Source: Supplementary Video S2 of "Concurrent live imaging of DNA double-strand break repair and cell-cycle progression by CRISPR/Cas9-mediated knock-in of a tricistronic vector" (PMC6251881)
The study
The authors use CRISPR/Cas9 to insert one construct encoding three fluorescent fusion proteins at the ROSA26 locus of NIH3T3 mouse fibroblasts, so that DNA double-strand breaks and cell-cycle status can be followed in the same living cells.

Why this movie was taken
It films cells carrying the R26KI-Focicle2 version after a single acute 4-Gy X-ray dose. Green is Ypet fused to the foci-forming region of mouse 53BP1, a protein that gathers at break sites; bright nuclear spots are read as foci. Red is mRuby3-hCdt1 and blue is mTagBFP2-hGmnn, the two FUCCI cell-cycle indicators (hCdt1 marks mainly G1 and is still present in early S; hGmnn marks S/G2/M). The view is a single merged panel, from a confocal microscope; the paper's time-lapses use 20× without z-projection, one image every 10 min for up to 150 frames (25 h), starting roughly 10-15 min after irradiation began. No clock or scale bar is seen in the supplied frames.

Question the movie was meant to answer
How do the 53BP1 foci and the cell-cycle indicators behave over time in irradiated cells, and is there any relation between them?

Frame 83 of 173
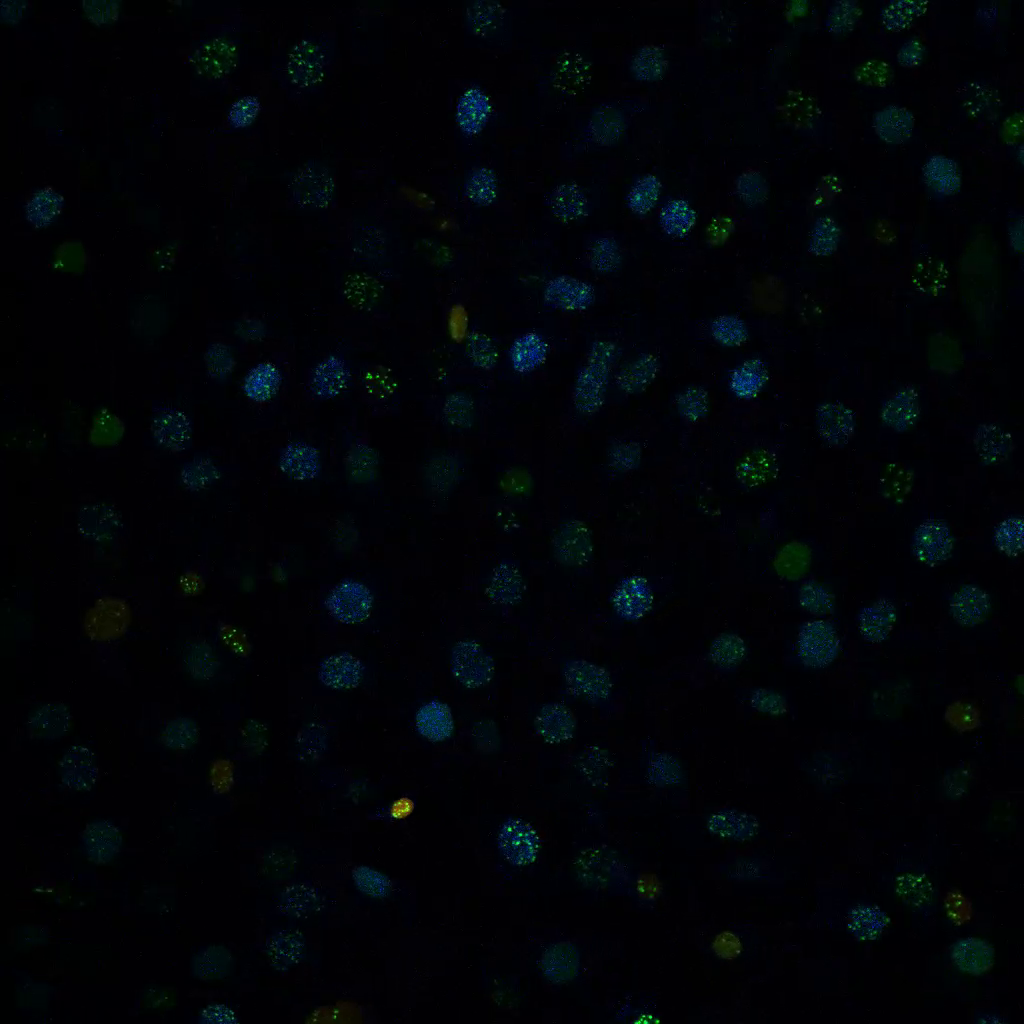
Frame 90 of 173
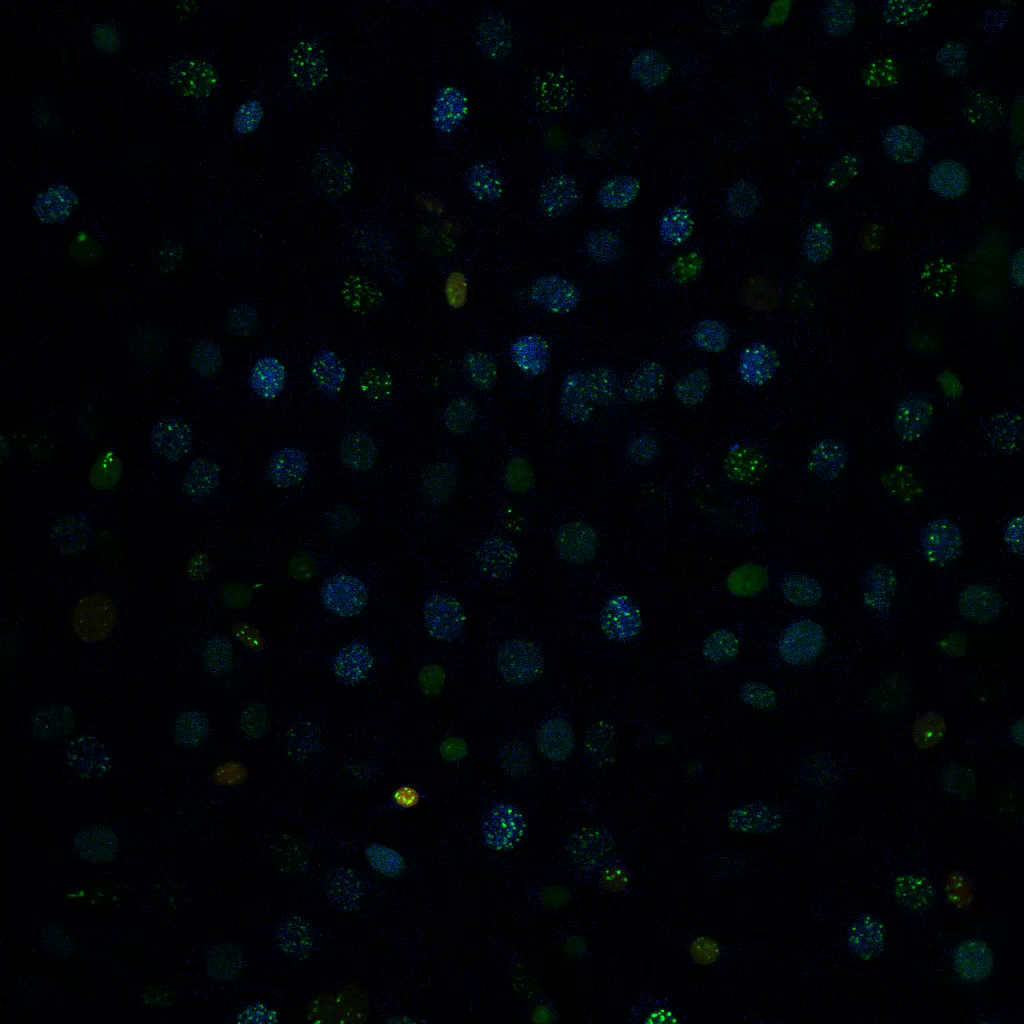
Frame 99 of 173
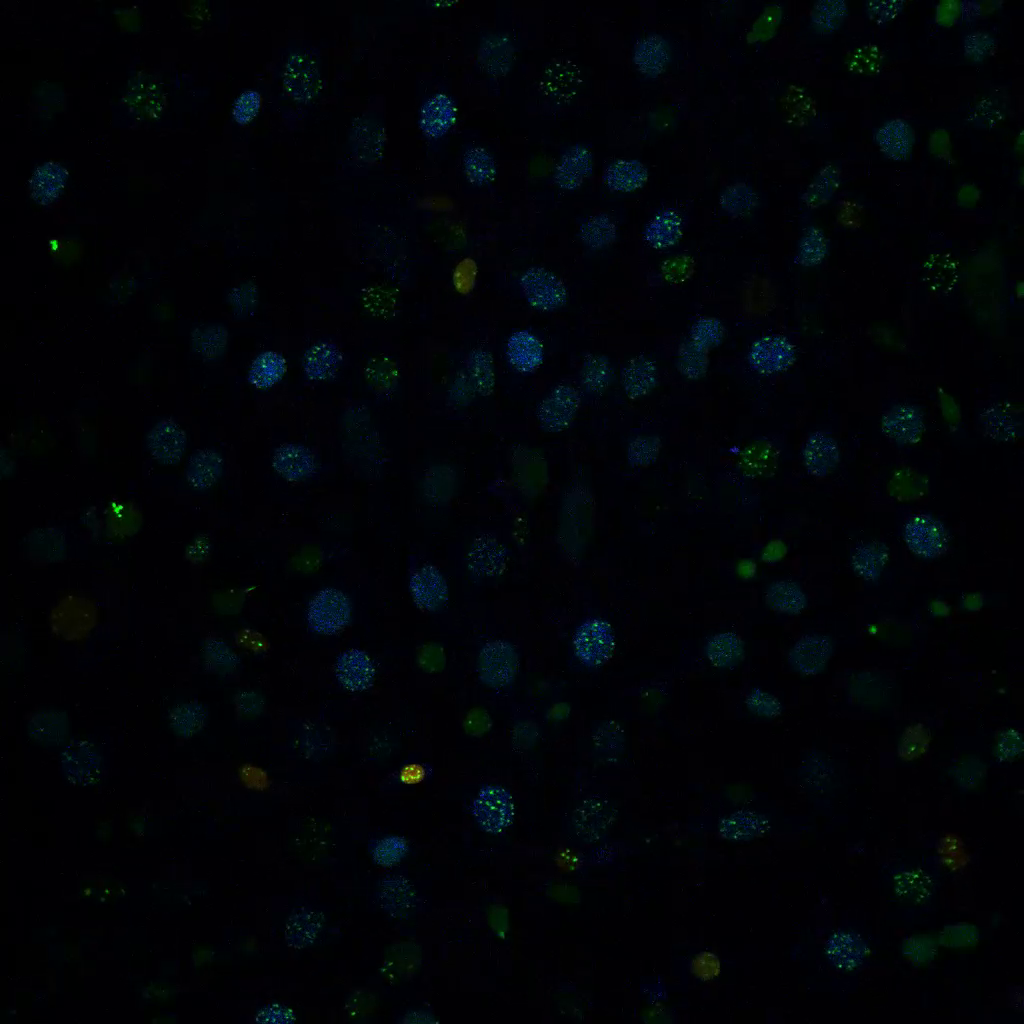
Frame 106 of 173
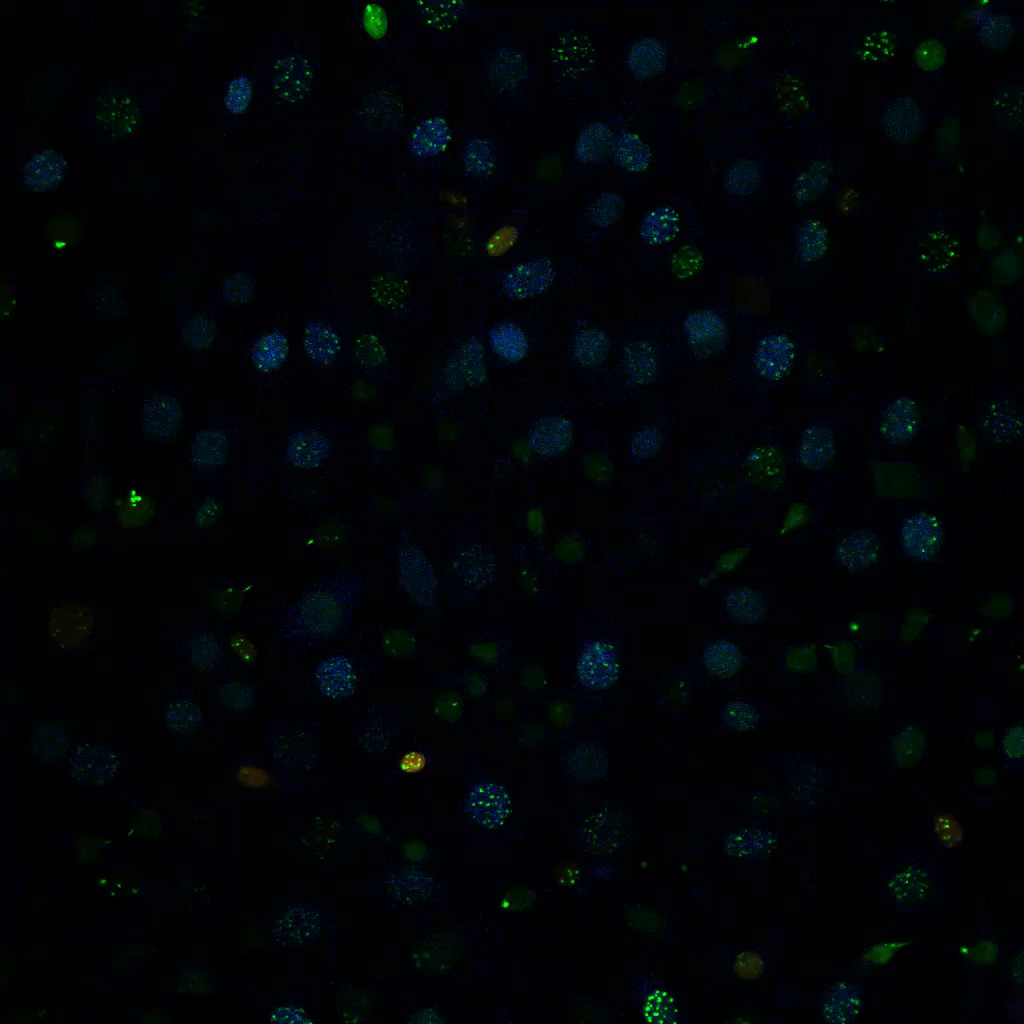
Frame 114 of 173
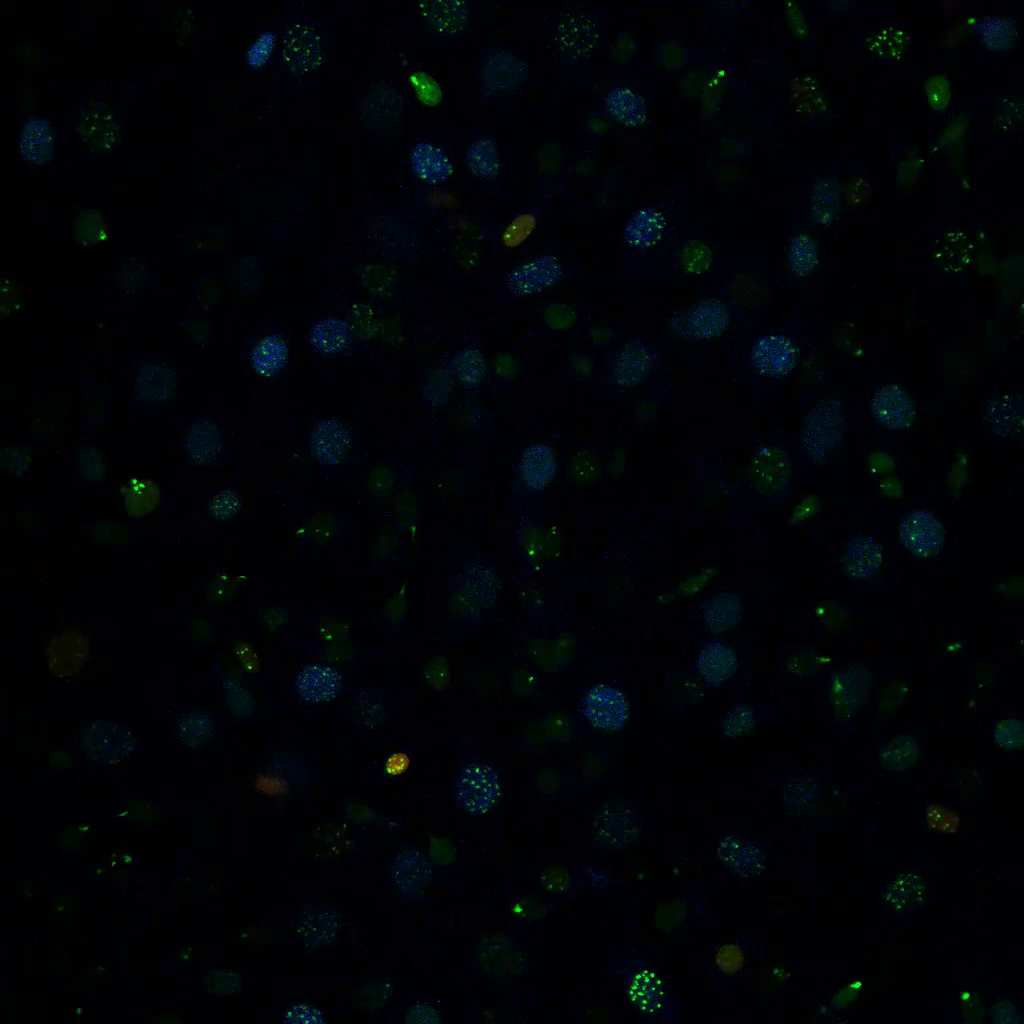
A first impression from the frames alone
A G2-held nucleus seems to lose hGmnn gradually in interphase, without dispersing or giving daughters. Frames: this focus-bearing nucleus is hGmnn-bright to about frame 125. It then dims over several hours, staying one intact, spotted nucleus, while a similar focus-bearing neighbour to its upper right stays hGmnn-bright, so uniform bleaching is a poor explanation. Everywhere else in the notes, hGmnn is lost abruptly through nuclear dispersal and division. Established: damaged G2 cells can activate APC/C-Cdh1 through p53-p21 and leave the cycle without mitosis, which can lead to tetraploid G1-like arrest or senescence. Inference: this may be such a mitosis-skipping cell among many that recover and divide. Focus drift or cell flattening could also dim it.

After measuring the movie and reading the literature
Damaged nucleus fades in two colours, undivided
After X-rays, one undivided cell nucleus slowly lost almost half of its blue cell-cycle signal; most but not all of that loss was shared by its green signal, and other nuclei that also faded went on to divide, so the fading does not show that this cell skipped division.

After 4 Gy most nuclei here build up hGmnn while full of 53BP1 foci; many then divide. The first reader picked one nucleus that faded without dividing and asked whether it left the cycle from G2.

First, what could not be tested: its fate after frame 173, DNA content, p21 and nuclear depth. Two tests came out against an exit: hGmnn did not approach zero, and hCdt1 did not rise.

The fading is real, in 1 of the 2 nuclei named. Followed from frame 71 to 173 the nucleus never disperses or splits. hGmnn falls to 0.54 of its earlier level, mostly over 4-5 h, then levels off and stays visible. In the second nucleus total hGmnn rises.

Most of the fall is shared. Diffuse Ypet falls to 0.65, and total Ypet with foci to 0.72. One measurement speaks for the reader: against total Ypet, hGmnn falls to 0.75 [0.71-0.79], the lowest of 13 nuclei compared, the rest lying at 0.94-1.35. The bright neighbour is at 0.94. A modest hGmnn-specific loss is therefore present. Against diffuse Ypet it is 0.82, the same as the neighbour, so its size depends on the reference. By comparison, Video S1 contains nuclei where one reporter falls to about 0.1 with Ypet largely kept.

Slow fading is not a mark of skipping mitosis. Of 39 long tracks ending earlier, 7 had dimmed to 0.71 or below; 5 gave two daughters, 1 dispersed with unclear daughters and 1 remained undivided. A further nucleus dimmed to 0.62 and then divided at frame 168. These dividers lost both colours about equally, however, so they account for the shared part of the candidate's fading, not for its excess.

The cause is untested. Edge sharpness is unchanged and foci became more contrasted, so simple defocus is unlikely to be the whole answer; uniform bleaching is excluded by nuclei that keep their hGmnn. Reduced shared expression, altered depth and weak APC/C-Cdh1 activity remain inferences. Display scaling limits precision.

The paper plots only population means and does not discuss single-cell gradual loss, although aphidicolin-held cells drift down on average in Fig 3C. Mitosis bypass with geminin loss over 4 h and Cdt1 rise is documented in PMC12316910. One ambiguous, partial fading in one cell adds little, and the exciting reading would itself be known behaviour.

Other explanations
1. Slow or partial p53-p21-APC/C-Cdh1 exit from G2: about 0.17. For: foci persist, no division seen, 4-5 h time course like slow geminin loss in PMC12316910, lowest hGmnn/total-Ypet ratio of 13 nuclei. Against: plateau above half, no hCdt1 rise, most of the fall shared with Ypet.
2. Focus or nuclear-depth change as the main cause: about 0.2, inside the best explanation. For: both colours fall, single plane. Against: edge sharpness unchanged, focus contrast up 1.33-fold; it would not predict the hGmnn excess.
3. Bleaching alone: below 0.05. hGmnn stays at 0.83-1.04 in tracks 6, 42, 217, and the ratio does not fall everywhere: 1.03, 1.09, 1.19 in tracks 42, 116, 217.
4. Swelling or flattening alone: about 0.05. Half-maximum area +11% while integrated blue falls 43%.
5. Missed division or tracking swap: below 0.03.
6. Slow pre-mitotic dimming with division after frame 173: possible, not testable.

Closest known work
Nearest: PMC12316910 (EMBO J 2025; opened, passages): RPE1 FUCCI cells with strong G2 damage lose geminin slowly (over 4 h, versus within 30 min at mitosis), after p21 rises and with Cdt1 accumulating, without division. Same: slow hGmnn fall, no division seen. Differs: here partial, mostly matched by Ypet, no Cdt1 rise; mouse fibroblasts, X-rays. What would be left as new is only the cell type and agent, and the exit itself is not shown.
PMC5418196 (opened, passages): cyclin B1 degradation and senescence from G2. Different reporter.
PMC4977570 (opened, passages): senescent fibroblasts that stay geminin-reporter positive.
PMC12100484 (opened, passages): FUCCI HeLa and BJ-1 after X-rays; no mitosis-skipping passage returned.
PMC4472673 (search result only): Fucci HeLa after 5 Gy.

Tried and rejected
My first reading that the hGmnn/Ypet fall was field-wide: rejected, tracks 42, 116 and 217 do not fall (1.03, 1.09, 1.19) and the match to the neighbour (0.82 each) holds only for diffuse Ypet; by total Ypet it is 0.75 against 0.94. Second named nucleus: rejected. Tracks 63 and 116 as repeats: rejected, both colours fell equally. Bright neighbour as proof against technical causes: excludes uniform bleaching only. Blue in Video S1 as hGmnn: rejected, used only to show that the measure finds colour-specific loss (0.07-0.14 blue with 0.76-1.07 green). Defocus as sole cause: not supported. Fate after frame 173: not testable.

